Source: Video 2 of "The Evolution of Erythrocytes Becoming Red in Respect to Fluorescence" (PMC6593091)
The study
The authors bred mice carrying a cytosolic tandem red fluorescent protein (tdRFP) under the ROSA26 locus, activated by CMV-Cre, and tested their erythrocytes as a tool for transfusion, imaging and flow cytometry.

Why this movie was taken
It is an intravital test. RFP erythrocytes (up to 0.5 ml) were given through a carotid catheter to an anaesthetised male C57BL/6 mouse with a dorsal skinfold chamber (striated skin muscle, subcutaneous tissue and skin under a cover glass), immediately before imaging. Single greyscale fluorescence panel, upright microscope; the methods give a 40x, NA 0.8 water objective, a filter set named as FITC, and 415 images per second, but the text says this video is at a different magnification from the paper's figure. RFP is the only label described; host erythrocytes are not labelled. The paper does not identify the bright and dark areas. No clock or scale bar; whether all recorded frames are kept and the playback speed are not stated.

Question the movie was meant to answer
Can individual transfused cells be distinguished in living tissue, and if so, where are they and how do they behave?

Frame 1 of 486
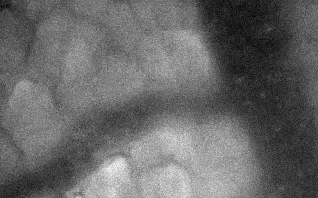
The tissue is living mouse skin, its microcirculation kept perfused beneath a chamber window. Blood normally enters through arterioles, exchanges gas and solutes in capillaries and drains through converging venules. Erythrocytes, packed with haemoglobin and lacking nuclei, are carried passively by the flow and deform as they go. Donor cells here retain cytosolic tdRFP, so a few can act as tracers among unlabelled host cells; the experiment asks whether each can be picked out and followed.

A wide vessel probably runs along one side of the field, joined by a narrower branch that curves between lobes of tissue. Both are dark, as expected if host blood lacks the label and its haemoglobin absorbs light, though the paper does not identify these areas. The brighter, rounded, closely packed bodies are probably subcutaneous fat cells or other tissue glowing by autofluorescence; their diffuse signal need not be RFP.

Several faint specks lie within the wide dark channel, where transfused erythrocytes would be expected, while the branch shows no convincing one. They are sparse, consistent with a small labelled fraction in host blood, but barely exceed the noise. One frame cannot show whether they move, so flow, its direction and whether the branch feeds or drains the larger vessel remain open.

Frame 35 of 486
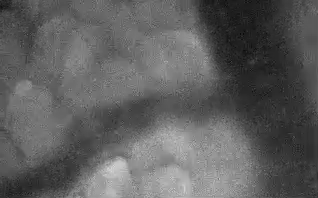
Blood is flowing through the wide vessel and carrying tdRFP erythrocytes with it, from beside the lower lobes, past the branch mouth and on along the vessel. One faint cell that starts beside the lower lobes can be followed through almost every frame, at a steady pace of a little under one cell width per frame, and by the end it is beyond the branch mouth. A few others take the same direction at similar or slightly higher pace, while the tissue lobes and vessel edges stay in place. Directed travel confined to the dark band shows that the band is a perfused lumen and rules out fixed autofluorescent granules or tissue drift for these specks.

The unlabelled host cells around them presumably make up most of the moving column but remain invisible. Labelled cells brighten and fade along the way, probably as they change depth or pass behind haemoglobin, so their varying number need not mean varying delivery.

The branch is perfused too. Very faint specks there shift toward the wide vessel, the clearest of them near the bend late in the interval. This makes the branch a probable tributary, although each speck is weak on its own.

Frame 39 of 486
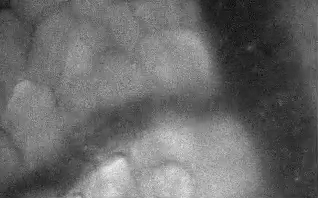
Blood in the wide vessel is carrying on the tdRFP erythrocyte that entered beside the lower lobes, and that cell is now beyond the branch mouth. It shifts in the same direction in every frame, away from the mouth, while the tissue lobes stay in place. A second faint cell, upstream of the junction beside the lower lobes, moves the same way toward the mouth over the last three frames, so the two share one stream.

The first cell's steps shrink from frame to frame, while the second shows no clear slowing. The first cell's average over these frames is still close to its pace since it entered, and single steps of so faint a cell scatter by about this much. Position error or brief jostling by host cells is therefore likelier than a real slowing, and a vessel-wide pulse is not supported.

The branch holds one very faint speck past its bend that edges toward the junction, in line with the inflow direction suggested there before, though its position is too rough to give a reliable speed.

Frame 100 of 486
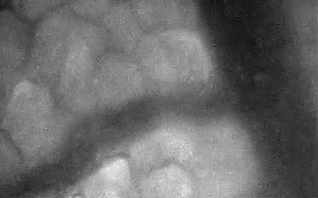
Blood keeps both vessels supplied with tdRFP erythrocytes, and in the branch it is draining toward the wide vessel. One cell enters the far end of the branch about halfway through the interval, brightens into a sharp speck, rounds the bend and advances nearly to the junction, at about one cell width per frame. Another travels the same stretch clearly faster and overtakes it. Every branch cell that can be followed goes this way, so the branch is a tributary and the meeting point is a converging, venular junction.

In the wide vessel the cell followed earlier leaves at the downstream end, and new ones replace it, including one that enters beside the lower lobes and runs on past the mouth. Most move at a little under one cell width per frame, but one covers more than twice that, and a soft speck by the far wall, level with the lower lobes, creeps at about a third of it. Neighbouring layers of the stream therefore travel at clearly different speeds, as expected when plasma near the wall is held back.

No speck stays at one site, which argues against labelled cells sticking to the wall.

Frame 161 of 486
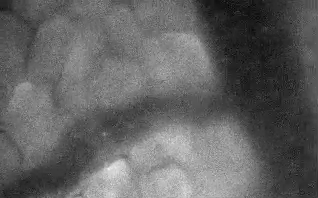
Blood in the branch is carrying a run of labelled cells, probably tdRFP erythrocytes, into the wide vessel. About ten can be followed along its dark lumen, and all of them go toward the junction. One enters at the far end, rounds the bend and can be traced almost to the branch mouth, speeding up on the way. Two more follow it closely enough that several cells are in the branch at once. Their paces differ about twofold, so a cell seen in one place and another seen shortly afterwards farther back are different cells, and no reversal of flow is needed to explain them.

Most of these cells cover one to two cell widths per frame, no slower than the cells in the wide vessel. The narrower tributary is thus well perfused, and the junction is a converging one, as in a collecting venule.

The wide vessel also keeps receiving labelled cells from beside the lower lobes, some as close pairs and some alone. All move downstream, at paces that differ several-fold. Such uneven arrivals are expected when rare donor cells are mixed at random among host cells, so they need not mean changing flow.

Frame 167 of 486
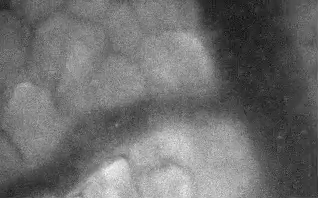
Blood in the branch goes on moving toward the wide vessel, carrying one bright, sharp cell that is probably a tdRFP erythrocyte. The cell, now past the bend, advances along the lumen toward the junction in every frame while the tissue lobes stay in place, in keeping with the converging, venular arrangement.

It covers well under one cell width per frame, about half the usual pace of the branch cells before it. Low flow throughout the branch is therefore a poor explanation. The cell is more likely in slow plasma near the upper or lower wall, or held back for a moment by host cells or brief wall contact. It keeps moving, so it is not firmly stuck.

In the wide vessel a faint cell in the outflow limb moves away from the branch mouth at about one cell width per frame. The other specks there are too faint to follow securely over so few frames.

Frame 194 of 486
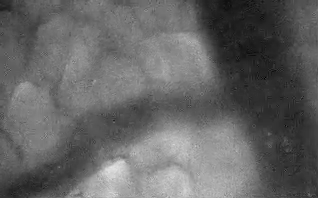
Blood in the wide vessel brings in a loose cluster of labelled cells, probably tdRFP erythrocytes, from beside the lower lobes toward the branch mouth. At least four enter at close intervals and advance the same way while the tissue stays in place, so this is flow rather than tissue drift. They do not keep formation. One moves at about two-thirds of a cell width per frame, while others that enter after it cover more than a whole width and catch it up. The make-up of the apparent pair therefore changes: the brighter member seen late need not be the one seen early. Different speeds at nearly the same place in the image suggest that the cells lie at different depths in the vessel.

The slow branch cell followed earlier speeds up two- to threefold as it nears the junction, before it fades. Its low pace was thus temporary, as if it had left slow plasma near the wall or been freed from crowding host cells.

A further cell in the outflow limb runs faster still, at about twice a cell width per frame. With both the wide vessel and the branch delivering blood to one junction, the remaining limb is the outflow.

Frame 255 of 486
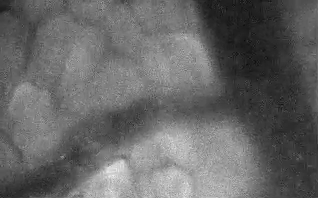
Blood in the wide vessel keeps running from beside the lower lobes, past the branch mouth and into the outflow limb, and it pulls neighbouring tdRFP erythrocytes apart as it goes. Two cells of the recent cluster pass the mouth close together on the lobe side and leave through the outflow limb at about one and a half cell widths per frame. A third that started beside them slows to about half a width per frame and is still near the mouth when they have gone. Shear between their paths is therefore strong. In rat retinal venules labelled erythrocytes are likewise slowest near the wall and fastest in the middle (PMC4465795), so the slow cell probably lies nearer the upper or lower wall, which this view cannot show.

About two dozen cells can be followed in this vessel over the interval. All go downstream, and their speeds span roughly fivefold. One fast cell passes the mouth as a short, elongated streak. Close pairs form and dissolve as fast cells overtake slow ones, so pairing need not mean that cells adhere.

The branch delivers several more labelled cells toward the junction, and none stays put in either vessel.

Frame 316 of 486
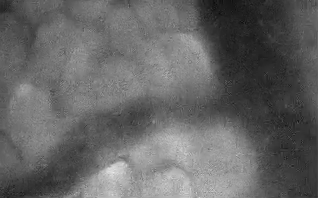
Blood in the wide vessel carries through the brightest and fastest labelled cell seen so far. The cell enters beside the lower lobes only late in the interval, crosses the branch mouth and leaves by the outflow limb some fifteen frames later, covering nearly three cell widths per frame, about three times the usual pace here. It is therefore not the soft patch seen beside the lobes shortly before, which was a different, slower cell. Its path is almost straight and its pace nearly even, as expected for passive transport in a fast central layer.

At the same time a broad, soft cell near the far wall moves the same way at only half a cell width per frame, so speeds within this one vessel differ more than fivefold. Slow plasma near the wall and fast flow at the centre would produce this.

The bright cell stays compact through most of the crossing, so brief passage through focus does not explain its signal well. It could hold more tdRFP, or be a small clump or a carried-over donor leukocyte; its speed rules out a leukocyte rolling on the wall.

The branch sends about ten more labelled cells toward the junction, with no sign of arrest.

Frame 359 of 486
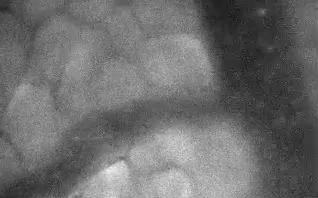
Blood in the wide vessel carries one probable tdRFP erythrocyte past the branch mouth and far along the outflow limb, parallel to the wall. It can be followed as one cell from near the mouth to the bright speck farthest from it at the end, at a nearly even pace of a little under one cell width per frame and with little sideways drift, which fits steady, laminar flow.

A broad, soft patch then comes up from beside the lower lobes along nearly the same path at about three times that pace, and it has almost caught the sharper cell by the end. Its blur fits a labelled cell in a deeper layer, out of focus and nearer the fast middle of the vessel, although blur alone does not prove depth. Fast and slow cells on one line of sight again point to strong shear through the depth of the vessel.

The sharp cell's brightness rises and falls along the way, probably as it tumbles or shifts in depth among host cells that absorb light. Other labelled cells follow more slowly beside the lower lobes.

In the branch several cells, including two close together near the bend, keep moving toward the junction.

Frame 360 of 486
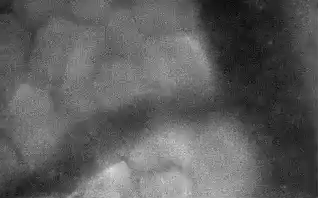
Blood in the outflow limb keeps moving away from the branch mouth, carrying a probable tdRFP erythrocyte a short step along the wall. This cell, which trailed the leading cell in the previous frame, stays compact and hardly drifts sideways. Its match is fairly secure because only one frame has passed. The leading cell is now just a faint trace, displaced by about the same amount in the same direction. If that trace is the same cell, the two kept their spacing, as expected in a shared, steady stream.

The leading cell may have faded by tumbling or sinking among absorbing host cells. However, the tissue lobes dim in the same frame, so a change in image brightness or compression could also explain this, as well as the loss of the softer patches near the mouth and the specks at the branch's bend. A faint new speck beside the lower lobes could be another arrival, but one sighting cannot establish that. The branch's flow direction gets no new test.

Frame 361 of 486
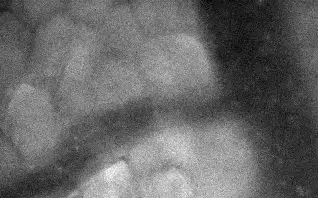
Blood in the outflow limb is probably still carrying the two tdRFP erythrocytes away from the branch mouth. The trailing cell matches a softer, fainter speck one short step farther on, and the leading trace lies by about the same step at the edge of view. If both matches hold, the cells have kept their spacing again, as expected in steady flow. The trailing cell has lost contrast, perhaps by tumbling or sinking among host cells, but stronger noise makes its position less certain.

The tissue lobes regain their outlines in place, and specks are again visible around the branch's bend. Their loss in the previous frame was therefore probably a compression effect rather than cells leaving or flow stopping. Whether these are the same branch cells cannot be told, so direction there gets no new test.

Beside the lower lobes, a soft patch and a separate faint speck are probably further labelled arrivals, though neither can be matched securely to the speck seen there before.

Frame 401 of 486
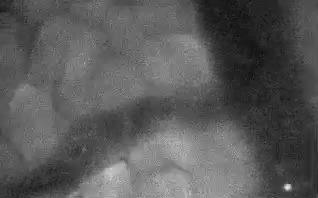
Blood in the wide vessel has just brought in the brightest labelled cell yet, a compact, round body beside the lower lobes. It came into view only two frames ago and already advances toward the branch mouth by about one cell width per frame, in the established direction. It outshines the softer patches just ahead of it and the tissue lobes, and is modestly brighter than the fast bright cell that crossed earlier. It may be a tdRFP erythrocyte close to the upper wall, with little host haemoglobin above it. A donor leukocyte carried over with the cells is also plausible, since CMV-Cre switches on tdRFP broadly and leukocytes lack haemoglobin, as is a small clump. The lobes dim at the same moment, which probably reflects display rescaling or compression rather than a tissue change.

Before this, fainter cells kept passing through the wide vessel, mostly at about half to two-thirds of a cell width per frame and one at well over a whole width. None stayed at one site. In the branch, a small bright cell enters the far end and moves toward the junction, with a faster one ahead of it, so the tributary is still draining into the wide vessel.

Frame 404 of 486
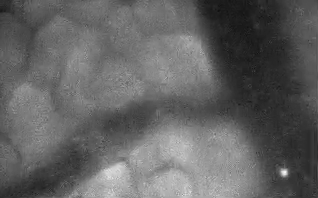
Blood in the wide vessel is carrying the very bright labelled cell from beside the lower lobes toward the branch mouth. The cell advances in every frame by nearly even steps of slightly more than one cell width on an almost straight path, so it is neither lodged nor visibly stopping and starting. It stays compact, round and bright throughout. That makes a momentary tumble through focus less likely as the cause of its brightness, and points to a steady depth or an intrinsically stronger signal.

Its pace is somewhat above that of most labelled cells followed in this vessel so far. It is therefore not in the slowest plasma at the wall, and it is not rolling on the endothelium. A faint patch ahead is lost in noise too soon to compare. An erythrocyte, a free-flowing donor leukocyte or a small clump would all fit.

The lobes partly regain their outlines while the cell stays bright, so compression explains their dimming better than display rescaling. Faint specks in the branch still shift toward the junction.

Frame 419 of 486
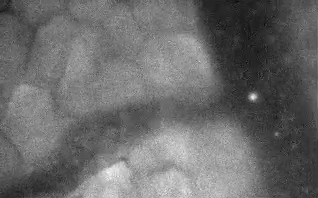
Blood in the wide vessel carries the very bright labelled cell from beside the lower lobes to the far edge of the branch mouth, without stopping or turning into the branch. It stays compact and bright all the way, which fits a steady depth, more tdRFP, a leukocyte or a clump. After one or two longer steps at the start, its pace is nearly even at slightly more than one cell width per frame.

A small, sharp but faint cell follows it and covers about a quarter less ground over the same frames, so their gap widens. Other cells show a wider spread: one ahead, on the lobe side, keeps about the same pace as the bright cell, while some toward the far wall cover only a third to a half of its distance. The bright cell thus travels as an ordinary passenger in one of the faster layers, which argues against a leukocyte rolling on the endothelium.

Its nearly straight path past the mouth fits a branch that drains into this vessel. A branch cell seen directly, past the bend, moves toward the junction at nearly two cell widths per frame, and a slower one follows farther back.

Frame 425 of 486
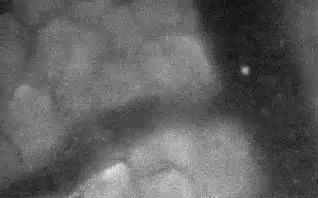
Blood in the outflow limb keeps carrying the very bright labelled cell away from the branch mouth, along a nearly straight path roughly parallel to the wall. Its first four steps are almost equal and the last two perhaps a quarter shorter. The other labelled cells show no matching slowdown, so the cause is probably local, such as crowding by host cells, or just position error.

The faint follower, now level with the mouth, covers only slightly less ground, so the gap between the two widens little. Other cells nearby move much more slowly, one of them toward the far wall at about a third of the bright cell's pace. Shear across the vessel is therefore still strong, even though these two happen to share similar layers. Matched travel with an ordinary dim cell fits passive transport of the bright one, whether erythrocyte, leukocyte or clump. Its dimming at the end coincides with loss of tissue detail, so compression may explain it.

Both tracked cells bypass the branch, consistent with drainage. Faint specks in the branch drift toward the junction as before.

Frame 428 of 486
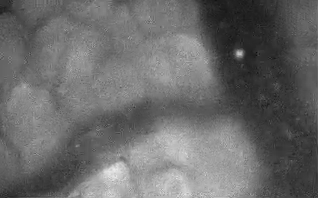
Blood in the outflow limb still carries the very bright labelled cell away from the branch mouth, but its steps are uneven: short, then more than twice as long, then intermediate. It never stops or reverses, and its path stays roughly parallel to the wall. Averaged over the short and long steps, its pace is the same as before, slightly more than one cell width per frame. The other labelled cells make no such jump, so neither a pulse of flow nor uneven frame timing explains it. Brief crowding by host cells that then gave way remains possible, and so does compression that held the cell's image back. Its signal recovers partly along with tissue detail, which supports compression as the cause of its dimming.

The follower covers perhaps a quarter less ground, so the gap reopens slightly, although its position is blurred. Another faint cell alongside it moves the same way, fitting a shared stream.

In the branch a speck moves a short way toward the junction in successive frames, at about half a cell width per frame. This is a slow member of the same draining stream.

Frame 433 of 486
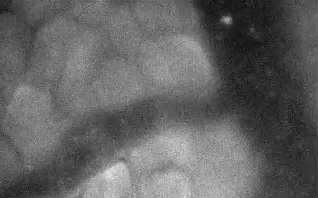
Blood in the outflow limb carries the very bright labelled cell almost to the edge of view, and the cell neither stops nor meets the wall. Most of its steps are similar, lengthening slightly, but one late step is about half as long again. The fainter cells show no matching jump, so a local push or position error is likelier than a pulse.

These followers, probably tdRFP erythrocytes, move the same way but cover only about half to two thirds of the bright cell's distance, so the gap widens. They travel in slower layers of the same stream. The bright cell is the one nearer the lobe-side wall, so the slower cells may lie near the vessel's upper or lower wall, which this view cannot show.

In the last frame the bright cell looks broader and uneven. It may have turned, or be a small clump, but compression could do this. In the branch, faint signal still shifts slowly toward the junction.

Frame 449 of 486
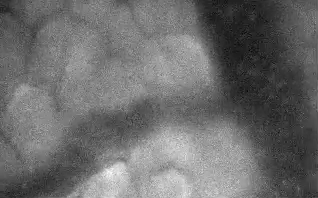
Blood in the outflow limb has carried the very bright labelled cell out of view, still passing along the lobe-side part of the lumen. Its compact shape at the edge of view gives no support for the suggested turning, and whether it was an erythrocyte, leukocyte or clump stays undecided.

Two fainter cells, probably tdRFP erythrocytes, then follow side by side beyond the branch mouth. They are probably cells that came in behind the bright one, since their paths lead back toward the mouth. The one farther from the lobes can be followed best: it sharpens from a dim patch into a small, elongated speck and moves at a nearly even pace, roughly two-thirds of the bright cell's last rate. Its neighbour advances at a similar or slightly lower pace until it is lost. This supports layers of different speed. The sharpening probably means the first cell turned or rose toward focus, though compression may contribute.

Both are gone by the end, so neither lodged. Other cells keep arriving from beside the lower lobes, and faint specks in the branch still move toward the junction.

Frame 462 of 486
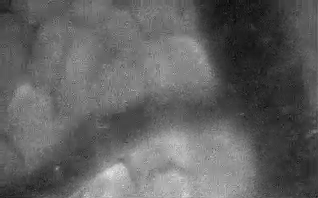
Blood in the branch goes on moving toward the wide vessel, now carrying two clear cells, probably tdRFP erythrocytes, one behind the other. The one behind enters the far part of the branch, brightens into a compact speck and advances along the lumen at a fairly even pace of about one cell width per frame; it is still short of the bend at the end. The speck ahead of it is fainter and moves the same way nearly twice as fast, reaching the bend and drawing away. Cells in this tributary therefore also travel in layers of different speed. The drainage direction agrees with every branch cell that could be followed before.

The steady advance gives no sign of wall contact or stalling.

In the wide vessel, isolated cells run quickly through the outflow limb and past the mouth. A brighter speck by the far wall moves in the same direction at only about half a cell width per frame, as expected in slow near-wall plasma; it lies at the edge of view, so its path so far is short.

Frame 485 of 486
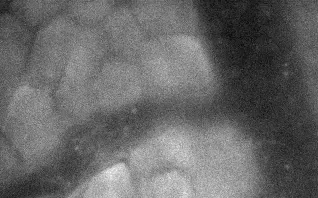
Blood in the branch drains toward the wide vessel, as the small labelled cell from its far part, probably a tdRFP erythrocyte, shows by rounding the bend and moving well on toward the junction. Its pace drops by perhaps a quarter in the later part, without stopping, and it has not yet entered the wide vessel. The faster cell ahead of it has already run on past the bend and faded near the junction. Another cell enters behind and follows at little more than half its pace, so three cells in one narrow vessel again travel at different speeds.

Along the far wall of the wide vessel a labelled cell moves steadily in the outflow direction, parallel to the wall, at roughly two-thirds of the branch cell's pace, which fits slow near-wall plasma. Late on, two specks appear in line there and advance with their spacing held. The trailing one best continues the track; the leading one may be a neighbour that came into focus or one previously blurred with it.

Several other cells in the wide vessel are slow too, at about half a cell width per frame, though a few still pass at twice that. The stream may have slowed a little. No cell is arrested in either vessel.

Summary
Blood in this skinfold microcirculation drains through a wide vessel joined by a narrower branch, probably a collecting venule and its tributary. Both carry tdRFP-labelled cells among unlabelled host erythrocytes. Dark lumens fit absorption by host haemoglobin; the brighter lobes are probably autofluorescent fat or other tissue. With no clock or scale, times are frame numbers and speeds are in cell widths per frame.

From the first frames, labelled cells enter the wide vessel beside the lower lobes, pass the branch mouth and leave by the outflow limb; one can be followed from frame 2 to about 53. Nearly fifty branch cells could be followed, all toward the junction, clearly from about frame 50. A cluster entering around frames 178–186 was pulled apart as its members took different speeds. A bright cell crossed the whole field in frames 296–311, about three times faster than most. A second, brighter one crossed at a more ordinary pace in frames 399–437. From about frame 454 to the end, three branch cells moved toward the junction at different speeds, while a cell crept along the far wall of the wide vessel.

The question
The movie answers it largely yes. Individual labelled cells can be distinguished and followed in living tissue, well over a hundred of them for at least six frames and a few across the field. The clearest are in frames 2–53, 296–311 and 399–437 (wide vessel) and 50–80, 115–155 and 454–485 (branch). They lie within the vessel lumens and move downstream with the stream, singly or in passing groups. None lodged: no speck in either lumen stayed at one site for long.

Many cells are faint, so some links are uncertain and cells are surely missed. Without an uninjected control or a second label, the specks are not proven to be tdRFP erythrocytes. Without scale or timing, true speeds cannot be given.

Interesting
Labelled cells in one vessel travelled at very different speeds. In the wide vessel most covered about half to one and a half cell widths per frame, with extremes from a third (near the far wall) to nearly three. Fast and slow cells often crossed the same place in the image, so depth in the vessel is the likely reason: slow plasma near the upper and lower walls, fast flow in the middle. In rat retinal venules labelled erythrocytes show such a profile, fastest at the centre (PMC4465795). I am confident of the spread, less of its cause, because fast cells were not consistently blurrier than slow ones. Depth-resolved velocimetry with timestamps would test it.

Two cells were far brighter than the rest (frames 296–311 and 399–437). Each could be an erythrocyte with more tdRFP, a donor leukocyte or a small clump, and the slower one a shallow erythrocyte; I cannot choose. Neither rolled on the wall. Leukocyte-depleted donor blood, a CD45 or nuclear label, and flow cytometry of the injected cells would separate these.

Labelled cells several times appeared as close pairs, but in frames 178–232 neighbours separated or overtook one another. Chance meetings in a sheared stream therefore explain them better than aggregation. Comparing how long pairs last with what their speeds predict would test it.

